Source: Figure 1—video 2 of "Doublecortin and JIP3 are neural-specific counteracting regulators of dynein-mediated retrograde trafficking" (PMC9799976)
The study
DCX is a microtubule-binding protein mutated in human lissencephaly. The authors ask whether and how it affects transport by the motor dynein, using live imaging in cultured mouse cortical neurons, biochemistry and single-molecule assays with purified proteins.

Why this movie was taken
It shows dynein itself in a neuron without DCX (Dcx-/y); Video 1 is the wild-type counterpart. Dissociated cortical neurons from newborn (P0) mice were transfected on day 6 in culture with RFP-tagged dynein intermediate chain (DIC, neuronal isoform IC-1B) and imaged on day 8 at 37°C on an inverted epifluorescence microscope. Single greyscale panel; bright signal is presumably DIC-RFP. The authors analysed axons about 100 µm from the cell body and counted a particle as mobile if displaced at least 5 µm. The methods give one image per 3 s; the file has about 101 distinct images among 299 frames, so many are repeats. The recording length is given inconsistently (180 or 300 s). No clock or scale bar; the cell-body side is not marked.

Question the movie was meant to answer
Do DIC-labelled particles move along the axon of a neuron lacking DCX, and if so in which direction, how far and how fast?

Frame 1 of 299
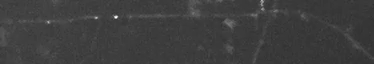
Cytoplasmic dynein is the main motor that hauls cargo back along an axon to the cell body. Axonal microtubules are known to point their plus ends mostly outward, and dynein walks toward minus ends, so active dynein carries endosomes, autophagosomes and signalling complexes retrogradely. To start those trips it must first get out into the axon, partly by riding as a passenger of kinesin, so a labelled particle can travel either way. The intermediate chain tagged here (DIC) sits in dynein's tail, where it helps link the motor to dynactin and cargo; it reports where dynein is, not whether it is pulling. DCX binds the microtubule lattice and could alter motor attachment or stepping, or which adaptors dynein recruits. This neuron lacks DCX, so its dynein works on tracks without that protein.

At the start, DIC-RFP fills a long, thin axon faintly, probably as soluble or sparsely bound dynein, and concentrates in a few compact puncta. Three stand out along one stretch, the brightest close to a second; each probably marks many dyneins gathered on a cargo, although overexpressed aggregates are possible. Fainter neurites branch off or cross nearby. One image cannot separate moving from parked particles, and with the cell-body side unmarked, retrograde cannot yet be assigned.

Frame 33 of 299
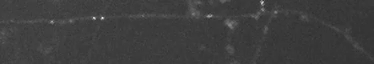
Without DCX, this axon still carries dynein-labelled particles in both directions, as runs broken by pauses. The brightest punctum runs toward its neighbour early on, then stalls just short of it; the two stay side by side without merging, probably held by a local obstacle, a weakly engaged motor or opposing motors on each cargo.

A second particle appears in the curved stretch of axon, passes the neurite crossing and covers nearly half the visible axon in about 20 frames, heading the same way as the brightest punctum's run. Such a long, one-way run fits processive motor transport, not diffusion. At the far end, a fainter particle advances more slowly the opposite way and seems to pass a parked one, though they may have swapped identities where they met.

DIC marks both driving and passenger dynein, so the fast particle could be pulled by dynein or carried by kinesin. Without a marked cell body, neither direction can be called retrograde.

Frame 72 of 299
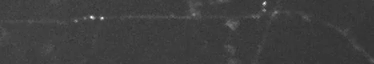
The lead particle shows how uneven a single trip can be without DCX. It first sprints about a sixth of the visible axon in some six frames, then almost stops for about twelve, and finally resumes in the same direction at roughly a fifth of the sprint's pace. Pausing without reversing suggests its motors disengaged, met an obstacle or were briefly balanced by opposing ones. By the end it has reached the stalled pair and can no longer be seen separately; the farther member brightens, so the traveller probably passed the nearer one and stopped beside or on the other.

Traffic from the opposite side gets through the same stretch. The fainter particle merges with the farther member by frame 48, a faint spot bridges the pair at frame 51, and a punctum of similar faintness stands on the near side at frame 54. One then appears beyond the oncoming lead particle at frame 60 and keeps going. If all are one cargo, it passed two residents and a head-on traveller, so neither parked nor oncoming cargo need block the track.

The punctum it had overtaken, parked until frame 42, restarts the same way by frame 45, rests, and hops again by frame 66 to stop just short of the pair. Some cargo halts here while other cargo passes, which fits tethering or docking of particular cargoes better than a closed obstacle.

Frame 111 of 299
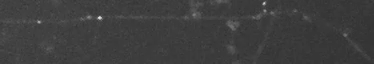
The crowded stretch proves to be a temporary stop: without DCX, dynein-labelled cargo can still leave it and run on. By frame 75 a compact DIC punctum stands beyond the pair, touching the one that stepped in from the opposite side; by frame 78 they are separate again. The brighter then leaves in the lead particle's direction, lies about a seventh of the visible axon beyond the pair by about frame 98, and parks. It is probably the lead particle, though the two that touched may have swapped identities. Fresh motor engagement or release from a tether could restart it; DIC cannot tell which.

The other joins the residents by about frame 81. A spot then shows between the pair at frames 96–99, the nearer member brightens by frame 102, and a faint punctum shows on its near side at frames 105–108, so that cargo may be working its way through.

Opposite movement also reaches farther along. A faint punctum is past the neurite junction between the residents and the crossing by frame 75 and runs on until frame 81. If it is the fainter particle seen earlier, its trip has covered about half the visible axon.

At the curved end, a new punctum enters and travels the lead particle's way in bursts separated by near-stops, so pausing is not confined to the crowded site.

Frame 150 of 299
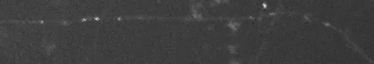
Dynein-labelled cargo now leaves the crowded stretch the other way too. The faint DIC punctum on the near side of the bright resident stands clear of it by frame 117. It moves away in two short steps with a rest between, to about frame 137. Its heading matches the cargo that joined the residents from the far side, so that one may have passed through, though a piece shed by the bright resident is possible.

The fastest movement of this interval is a faint punctum going the lead particle's way. It separates from the parked puncta near the neurite crossing by frame 117–120, passes the next neurite junction and covers about a third of the visible axon by frame 141, when it touches the punctum that had stepped out. By frame 144 only one punctum is resolved, slightly back toward the residents. That small reversal could mean opposing motors trading control, a push or pull from the newcomer, or a swap of identities.

In the curved stretch, two puncta travel the lead particle's way. Both advance most by about frame 124, then slow to a creep at separate places. Without DCX, pausing therefore occurs at several sites, so one obstacle cannot explain it all. The earlier departing punctum remains essentially parked, while the residents shift only slightly. The cell-body side is still unknown.

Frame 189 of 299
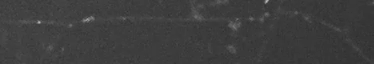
Even a long-stalled cargo can restart without DCX. The bright nearer resident stays put until about frame 163, then makes most of its move toward the farther one by frame 169, while that neighbour holds still, so axon sway cannot explain it. By frame 183 the two overlap as one elongated DIC patch. They may be lying side by side or physically joined; this resolution cannot distinguish docking from fusion. The stall was therefore probably a reversible tether or motor balance.

In the curved stretch, a punctum advances in bursts in the lead particle's direction, rests beside a parked one from about frame 159, and appears on its other side by frame 174, though they could have swapped identities. Near the neurite crossing, another punctum steps the same way from about frame 162, seems to pass a parked one by frame 168, and rests from frame 171. If these did pass, a parked cargo need not block the track.

The earlier departing punctum hops onward by frame 171 and slips slightly back. On the near side of the residents, the punctum that had stepped out earlier moves again from about frame 173, away from them, and dims, perhaps by losing focus. A new faint punctum settles between the residents and the departed one by about frame 159. Most displacements are short, and retrograde remains unassigned.

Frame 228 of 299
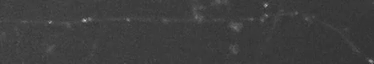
A DIC-labelled cargo reverses here: the earlier departing punctum, nearly still until about frame 219, moves back toward the residents by frame 225. The shift is several times its jitter in this interval while its neighbours hold still, so axon sway is unlikely. Opposing motors probably traded control, though a swap with another faint punctum cannot be excluded.

The residents' elongated patch resolves into two adjacent puncta by frame 195 and stays that way, which favours side-by-side docking over fusion.

The punctum that had rested on the residents' side of the neurite crossing moves again in the lead particle's direction. It advances in uneven steps and reaches the next neurite junction by about frame 207–213, where it cannot be told apart from the local signal. A punctum stands on the far side by frame 216 and keeps going, probably the same cargo after a brief pause.

Another punctum enters at the curved end by frame 228. Supply therefore continues without DCX, but most residents stay parked and retrograde remains unassigned.

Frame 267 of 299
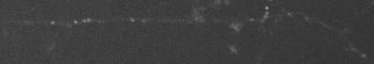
When two dynein-labelled cargoes meet in this axon, they need not stay together or keep their headings. The punctum that crossed the junction runs on in the lead particle's direction and reaches a parked one by about frame 240. The two overlap by frame 243, the patch shifts back the opposite way at frame 252, and two puncta stand apart by frame 255. Either the traveller reversed or the parked cargo was released while the traveller took its place. The shared shift hints at brief coupling between cargoes with opposing motors, but overlap hides who moved whom.

Just beyond the residents, a punctum shows apart at frames 231 and 237 and pressed against them at 234 and 243, so a cargo probably shuttles on and off this site. Another stands there from frame 261, while two remain and the brightest spot weakens. The bright resident was therefore probably several cargoes, one of which left. In the neurite meeting the axon near the curve, an elongated DIC patch divides, with one part moving toward the junction.

The punctum at the curved end only creeps inward, slipping back once, while one in the curved stretch, parked until about frame 255, hops the lead particle's way by 258. Apart from the first run, motion here remains brief and interrupted; retrograde is still unassigned.

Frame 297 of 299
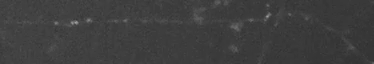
Parked dynein-labelled cargo is still being released as the recording ends. Among the residents, three DIC puncta barely move until frame 287; the outermost then shifts onward at frame 288, and by frame 291 the middle one has left its place and two lie close together farther along in the lead particle's direction. Most simply, it followed its neighbour and stopped behind it, though it may have passed. By frame 297 the cargo parked between the residents and the neurite junction has probably hopped the same way. Nearby puncta hold still, so these quick steps after long rests fit motors re-engaging or tethers releasing rather than axon sway.

Traffic also runs the other way. The long-departed punctum still creeps back toward the residents, and the one at the curved end reverses its inward creep and apparently leaves the field by about frame 291.

This DCX-less axon thus moves DIC-labelled cargo both ways, with a few long runs among mostly short, interrupted movements. Whether DCX loss changed that needs many wild-type and mutant kymographs and a known cell-body side.

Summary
Dynein pulls axonal cargo toward microtubule minus ends, normally toward the cell body, but also rides outward as a passenger of kinesin. DIC-RFP therefore shows where dynein is, not whether it is pulling. In this DCX-less axon, DIC marks a faint background and discrete puncta, probably clusters of motors on cargo.

One lead particle covered nearly half the visible axon in frames 9–33, then sprinted, paused and crept to a crowded stretch by frame 72. A fainter one went the opposite way, apparently through the same residents, by frame 81. By frame 98 a punctum had left the crowded stretch onward; by frame 117 another had left the opposite way, and by 141 a fast faint punctum had run in to meet it. A long-stalled resident restarted near frame 163 and docked beside its neighbour. The onward punctum reversed between frames 219 and 225, and two cargoes met and separated between frames 243 and 255. Parked cargo was still restarting at frames 287–297. If 101 images span 300 s, each frame number is roughly one second. Traffic was two-way, a few long runs among mostly short steps and long rests, fitting intermittent motor engagement, opposing motors or tethering.

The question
The movie answers this partly. DIC-labelled particles do move without DCX, and in both directions. The longest run is the lead particle's (frames 9–72, nearly three quarters of the visible axon). Others in its direction are the onward punctum (81–98), the fast faint one (117–141, about a third) and a stop-and-go trip of similar length (about 162–241). In the opposite direction, the fainter particle probably covered about half the visible axon (frames 18–81), if it kept its identity past the residents and the lead particle; shorter examples are the stepwise trip at 42–137 and the reversal at 219–225. Most other displacements are short, and many puncta stay parked.

Retrograde and anterograde cannot be assigned because the cell-body side is unmarked. Without a scale bar or certain timing, speeds in µm/s and the 5 µm mobility cutoff cannot be applied. The wild-type companion movie also shows stepwise movers in both directions among many parked puncta, so pausing alone is not a sign of DCX loss; one axon of each kind cannot show what DCX loss changed.

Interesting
1. Cargoes repeatedly gather and restart in one stretch (frames 33–297), yet some probably pass through it. It could be a microtubule-end cluster, an organelle docking point or a presynaptic site, although dynein puncta in other young cultured neurons did not coincide with a presynaptic marker (PMC4893161). I am fairly sure of the gathering, unsure of its cause. Co-imaging EB3, mitochondria and synaptophysin would test this, with wild-type axons compared.

2. Two cargoes overlapped, shifted together and separated (frames 243–255), and another small reversal came as two met (frames 141–144). This could mean brief mechanical coupling between cargoes with opposing motors. My confidence is low, since overlap hides identities. Faster two-colour imaging, with DIC and a photoactivated cargo marker such as Rab7, could follow each one.

3. Long runs in the lead particle's heading outnumber opposite ones, but a faint particle also went far the other way. The two headings could use different motor teams, such as dynein pulling one way and kinesin carrying dynein the other; in human neurons most outward-moving dynein is itself fast, about 3.5 µm/s (PMC10896695), so speed alone would not tell them apart. My confidence is low for the asymmetry and its cause, as few particles were seen. Marking the cell body, mapping microtubule polarity with EB3 and acutely inhibiting dynein would separate these.

